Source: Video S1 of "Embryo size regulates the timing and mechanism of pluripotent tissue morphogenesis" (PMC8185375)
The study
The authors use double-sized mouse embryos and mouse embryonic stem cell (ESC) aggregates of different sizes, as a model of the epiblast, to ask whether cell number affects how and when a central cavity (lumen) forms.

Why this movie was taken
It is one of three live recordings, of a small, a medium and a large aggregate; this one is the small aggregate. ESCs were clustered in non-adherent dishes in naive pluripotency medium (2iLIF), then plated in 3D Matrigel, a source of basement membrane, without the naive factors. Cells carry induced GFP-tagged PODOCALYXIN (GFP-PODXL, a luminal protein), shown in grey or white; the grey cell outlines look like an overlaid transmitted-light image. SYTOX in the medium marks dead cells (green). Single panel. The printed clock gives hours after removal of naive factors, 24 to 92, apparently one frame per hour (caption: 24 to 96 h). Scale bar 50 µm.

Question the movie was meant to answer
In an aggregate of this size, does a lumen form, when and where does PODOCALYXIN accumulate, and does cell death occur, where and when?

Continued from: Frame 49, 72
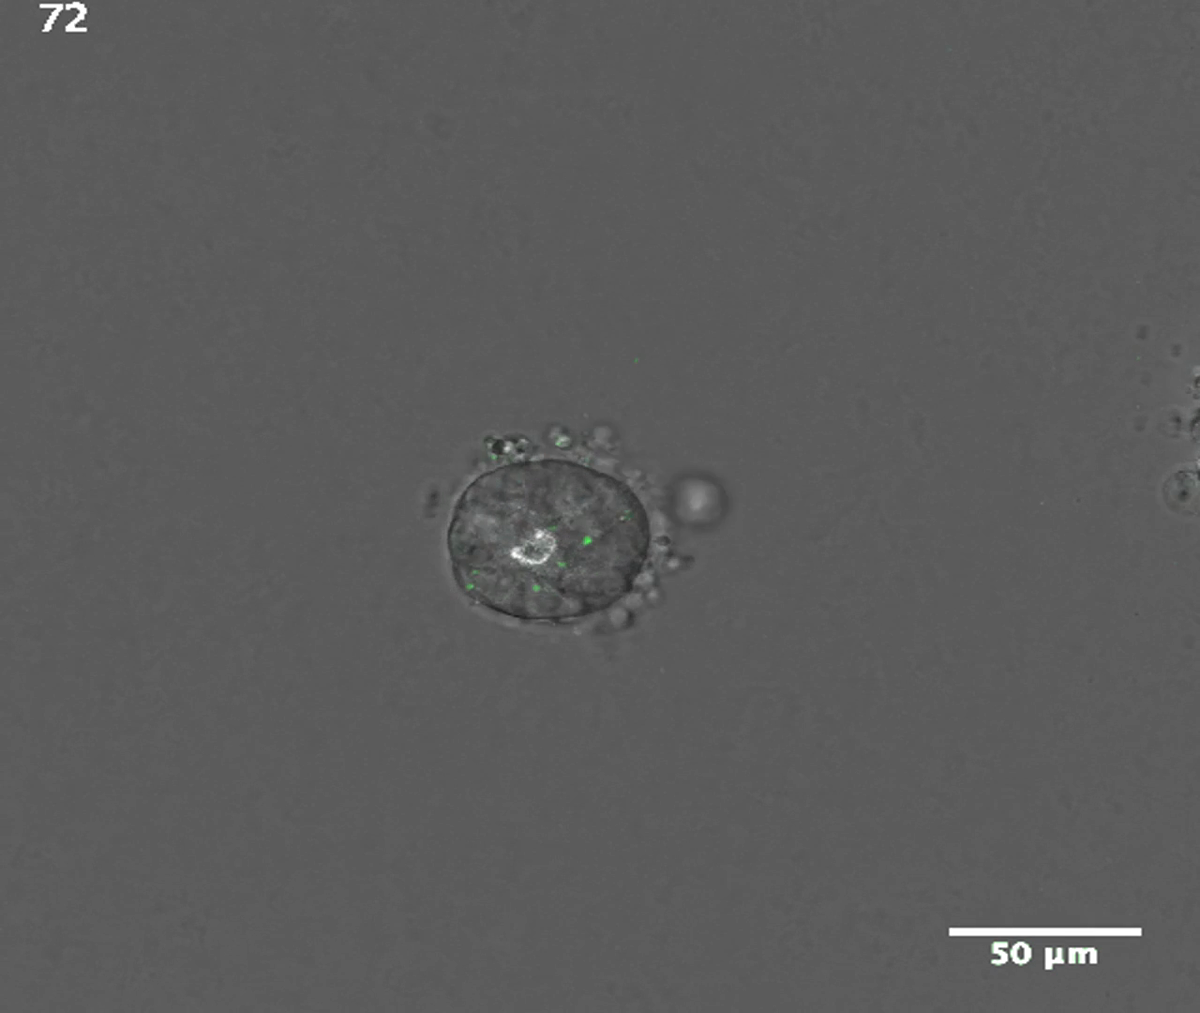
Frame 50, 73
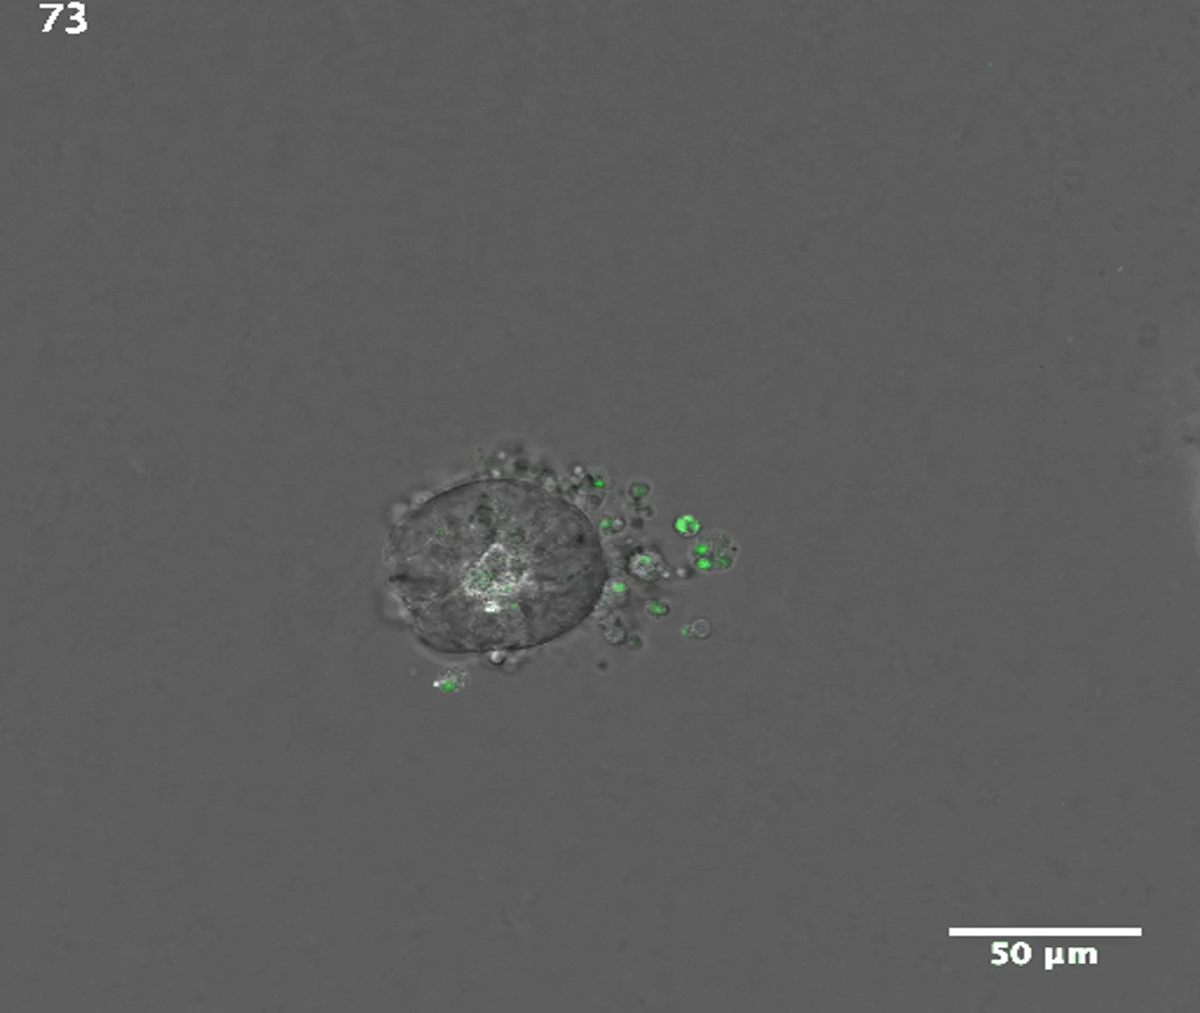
The epithelium keeps its PODXL-lined centre, but widening of the lumen cannot be judged across this hour. The GFP-PODXL ring is about 17 µm across instead of 11, angular and patchy, with one intense cluster at its lower margin. The aggregate has moved by about 14 µm and a neighbouring structure at the field edge has gone out of focus, so this is probably a different section through the same cavity. Its granular interior suggests that the plane partly grazes the apical surface. Fine lines running from the ring to the outer surface look like borders of wedge-shaped cells sharing one apical centre.

Many bodies lie beside one flank outside the tissue, several strongly SYTOX-positive, which confirms substantial death there. Their sudden appearance probably owes much to the new plane, because rounded bodies were already outside for several hours; when they died is therefore uncertain. SYTOX specks inside the tissue now concentrate over the PODXL-lined centre and are sparse elsewhere. Small fragments may lie in or above the lumen, perhaps released from the apical surface. In other mouse ESC spheres in Matrigel, half had apoptotic cells on the apical side as the central lumen opened at 72 h (PMC7966855). Because PODXL assembled here long before, death is more likely to add debris to the cavity than to have begun it.

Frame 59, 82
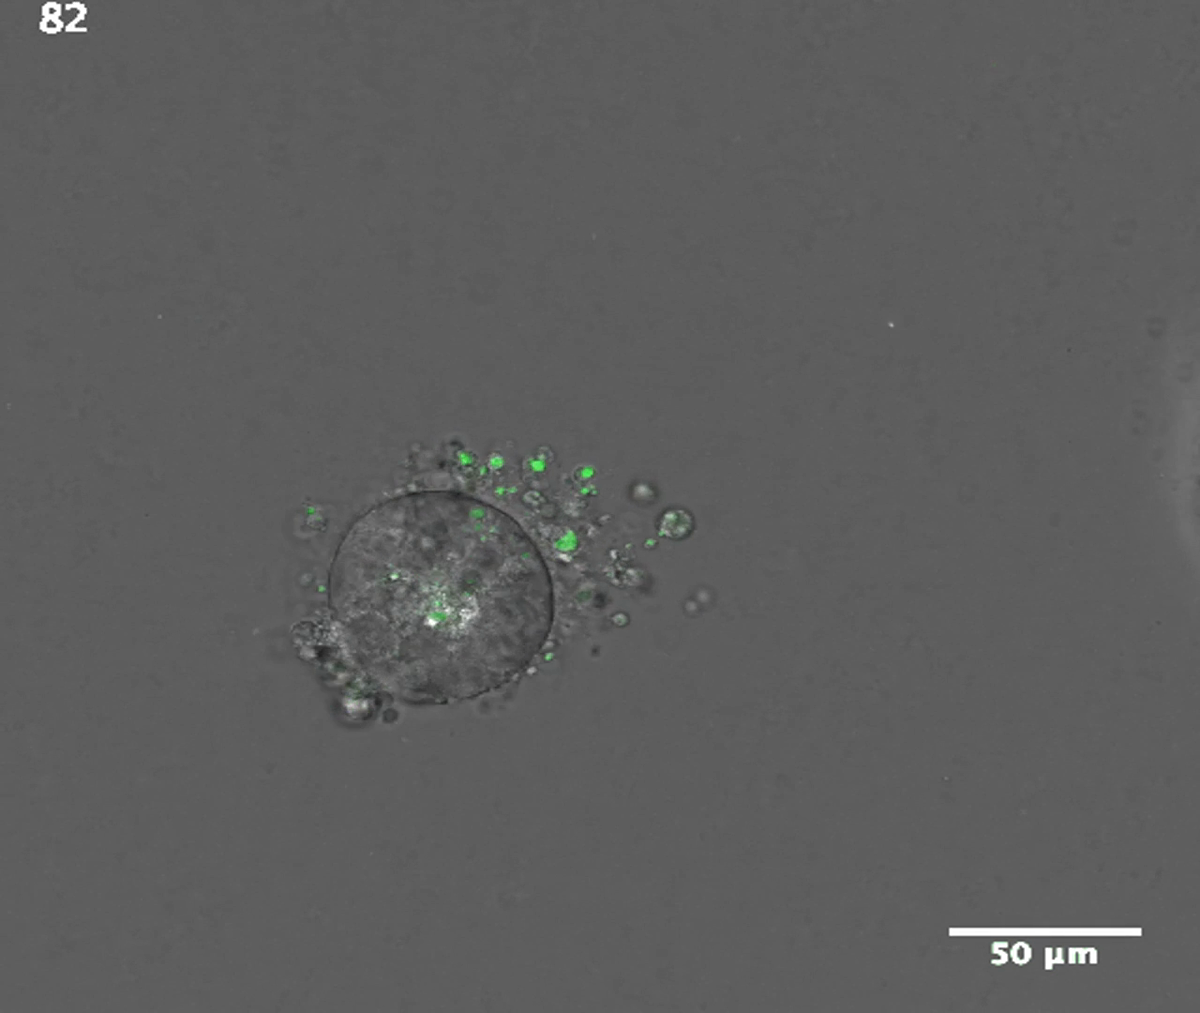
The epithelium probably keeps its lumen while dead material collects in or over it, and the cavity changes shape rather than steadily widening. At 74 h GFP-PODXL forms its sharpest ring yet, about 14 µm across, and the interior is now darker than the surrounding cytoplasm, the first clear sign of an open space. The ring is still present at 75 h, stretched to about 17 by 12 µm. It becomes patchy at 76 h, encloses an oblong area at 78 h and spans about 24 µm at 79 h, then looks compact and mottled from 80 to 82 h. Soft, fluid-filled walls could deform as cells divide or push, but rotation or a shifted focal plane could give the same sequence, so collapse is not shown.

SYTOX is clearly concentrated at the PODXL-lined area from 76 to 82 h, several times denser there than in the rest of the tissue. Dying cells or fragments were probably released apically into the lumen, although debris lying above the section is possible. This follows PODXL assembly by tens of hours and the first ring by about four, so it is unlikely to have started the cavity, but it may affect the cavity's later shape. Dead material remains more abundant outside. Meanwhile the tissue section grows from about 57 by 50 to 62 by 55 µm.

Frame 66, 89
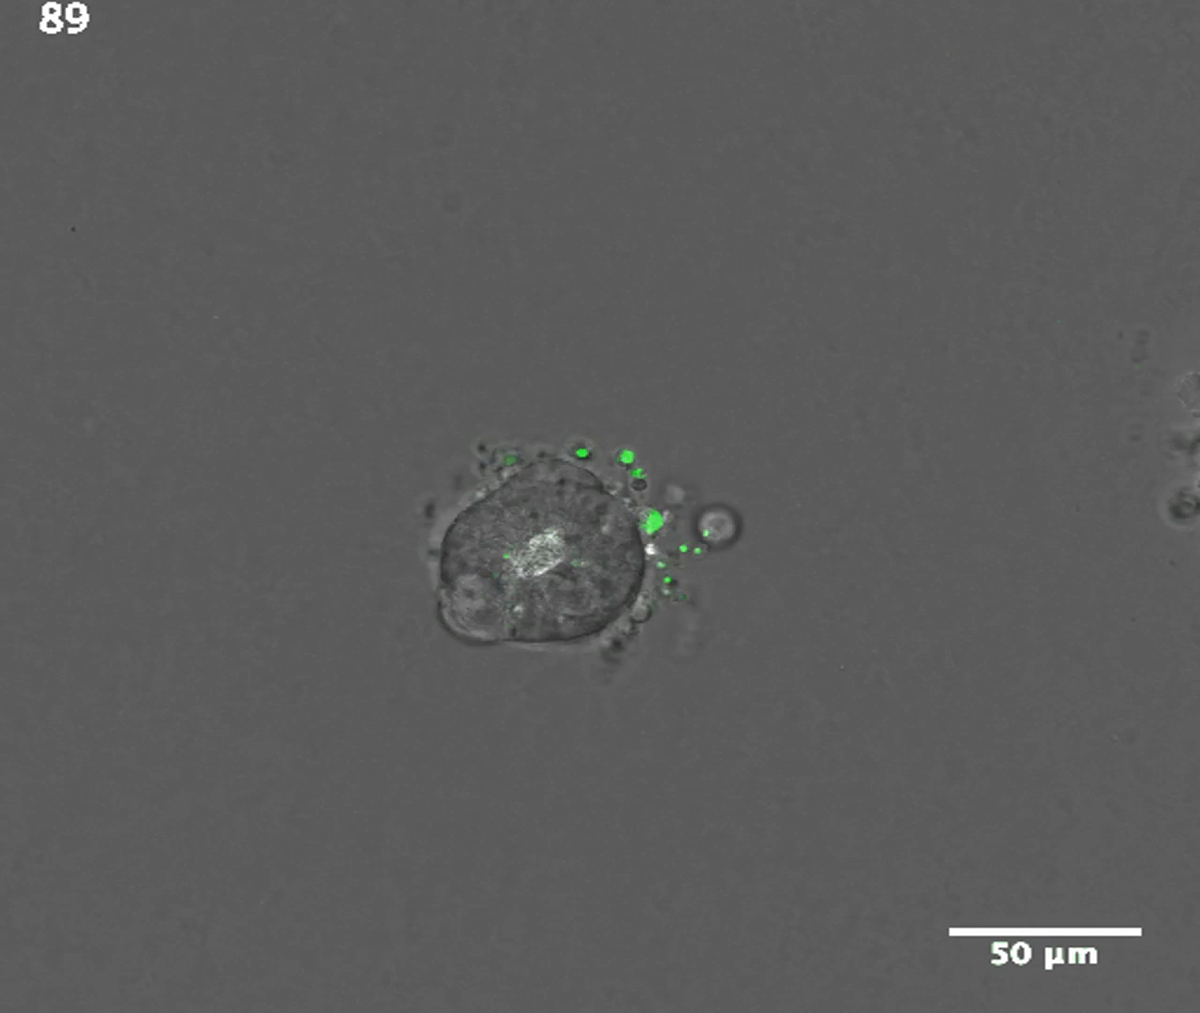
The epithelium still has one central apical domain at 89 h, so the PODXL scatter earlier in this interval was not lasting loss of polarity. GFP-PODXL spreads into weak patches by 84 h and scattered specks at 86 h, regathers at 87 h, fades again at 88 h, and by 89 h outlines an oblong about 18 by 8 µm. Its mottled interior suggests a narrow lumen cut obliquely or apical membrane seen face-on; a clear wide cavity is not shown.

The tissue reaches about 66 by 54 µm at 86 to 87 h, then measures roughly 55 by 47 µm at 89 h. Between 88 and 89 h the aggregate is displaced by about 30 µm and a blurred neighbouring structure becomes sharp, so this is a different section rather than real shrinkage, and the return of a neat PODXL patch at 89 h may owe as much to the plane as to the cells.

A pale, rounded lobe about 17 µm across is visible at the margin at 89 h without strong SYTOX, perhaps a swollen cell, bleb or cell leaving the epithelium; it may already have been there outside the earlier plane. SYTOX overlaps the PODXL area at 84 h and strongly at 87 h, but leaves only small specks inside at 89 h; the largest dead bodies remain outside.

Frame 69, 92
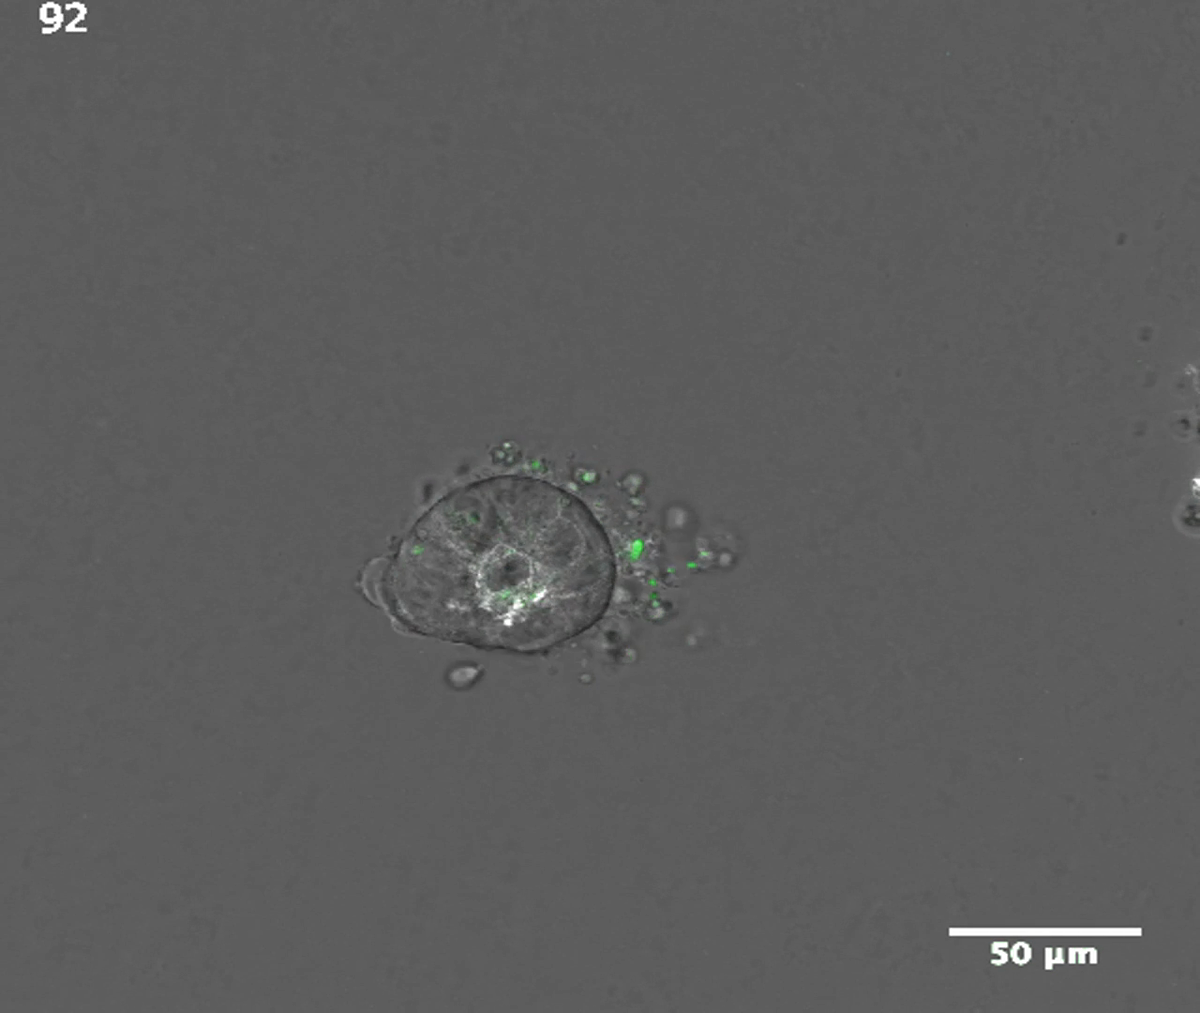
The epithelium ends the movie with its clearest lumen: at 92 h GFP-PODXL lines a near-complete ring about 15 µm across around an interior darker than the surrounding cytoplasm, and fine borders radiate outward like the sides of wedge-shaped cells. PODXL was weak and scattered at 90 h and mottled and off-centre at 91 h, so the sharp ring probably owes more to the cavity entering the focal plane than to opening within an hour. It resembles the 74 h ring in size, so sustained widening is not shown. A bright PODXL patch below the ring may be folded or obliquely cut apical membrane, or vesicles beneath it.

SYTOX specks lie within the PODXL-rich area at 90 and 91 h and along the ring's lower margin at 92 h, leaving the dark interior itself clear. Dead material is therefore still near the apical surface, but does not fill the cavity. Outside, a vesicle-like body swells from about 10 to 13 µm by 91 h and is lost by 92 h, perhaps by rupture. Overall, PODXL gathered centrally before detectable death, so this small aggregate probably formed its lumen through polarisation and membrane separation, though live imaging alone cannot exclude a later contribution from death.

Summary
Basement membrane probably marks the outer cell surfaces as basal, so the cells direct PODOCALYXIN inward to a shared apical site, where its charged coat is thought to push membranes apart. At 24 h about four lobed cells show no central PODXL. GFP-PODXL flashes where the cells meet at 25 and 28 h, then gathers lastingly from 36 to 40 h and forms a bright star at 51 h, as expected of a rosette of polarised cells. It fades briefly at 45, 55 and 65 to 67 h but returns each time. Around 68 to 69 h it lines an elongated seam, possibly a slit, and from 72 to 75 h it forms rings, with a clearly dark interior at 74 h. The apical domain then varies in shape and clarity, partly through changing focal plane, until a sharp ring about 15 µm across encloses a dark space at 92 h. The aggregate's section grows from under 30 to more than 60 µm in its longest axis. Weak SYTOX signal appears near its edge by 50 h. Small amounts lie near the apical site from 54 h, and more from 76 to 82 h, but most dead bodies lie outside.

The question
The movie answers partly. A lumen probably forms: PODXL accumulates centrally, briefly from 25 h and lastingly from 36 to 40 h; a possible slit appears at 68 h and rings at 72 to 75 h, and 92 h shows the clearest cavity. The exact opening time is uncertain because one shifting section can miss a narrow lumen; the plane changes at 73 and 89 h. Death does occur. It is weak and mostly peripheral at 50 to 53 h, and slight beside or over the PODXL patch at 54 to 55 and 59 to 64 h. From 73 h it is prominent outside, and it is concentrated at the PODXL-lined area at 73, 76 to 82, 87 and 90 to 92 h. PODXL assembly preceded detectable death by more than ten hours, and dead material never filled the rings at 72, 74 and 92 h. Death is therefore unlikely to have started the cavity, but a contribution to clearing it remains possible. In the companion medium aggregate, PODXL starts at several sites and SYTOX-positive material packs the PODXL-lined centre by about 65 h. The contrast suggests a size effect, but with one aggregate of each size it cannot prove one.

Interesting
First, central PODXL is lost at 45, 55 and 65 to 67 h, about ten hours apart, and the aggregate is notched or lobed in the last two. Descendants of about four cells might divide nearly in step, withdrawing apical membrane and then restoring the same site. Refocusing or rotation is an alternative and no division is resolved, so confidence is low. Volumetric imaging every few minutes with PAR3 or ZO-1 and nuclear reporters would decide.

Second, smooth bulges at 66 to 67 h and rounded bodies outside from 68 h precede strong SYTOX outside at 73 h. The epithelium may expel cells basally before they die. Confidence is moderate for shedding, but low for the order, because the plane and overall image brightness change at 72 to 73 h. Mosaic membrane labelling, a caspase reporter and caspase inhibition would test this.

Third, the ring is about 14 µm across at 74 h and 15 µm at 92 h, in tissue sections of similar size. Fluid entry may be balanced by leakage or wall tension, or the two planes may cut the cavity differently. Confidence is low. Lumen volume measurements with ion-transport or myosin inhibitors would help.

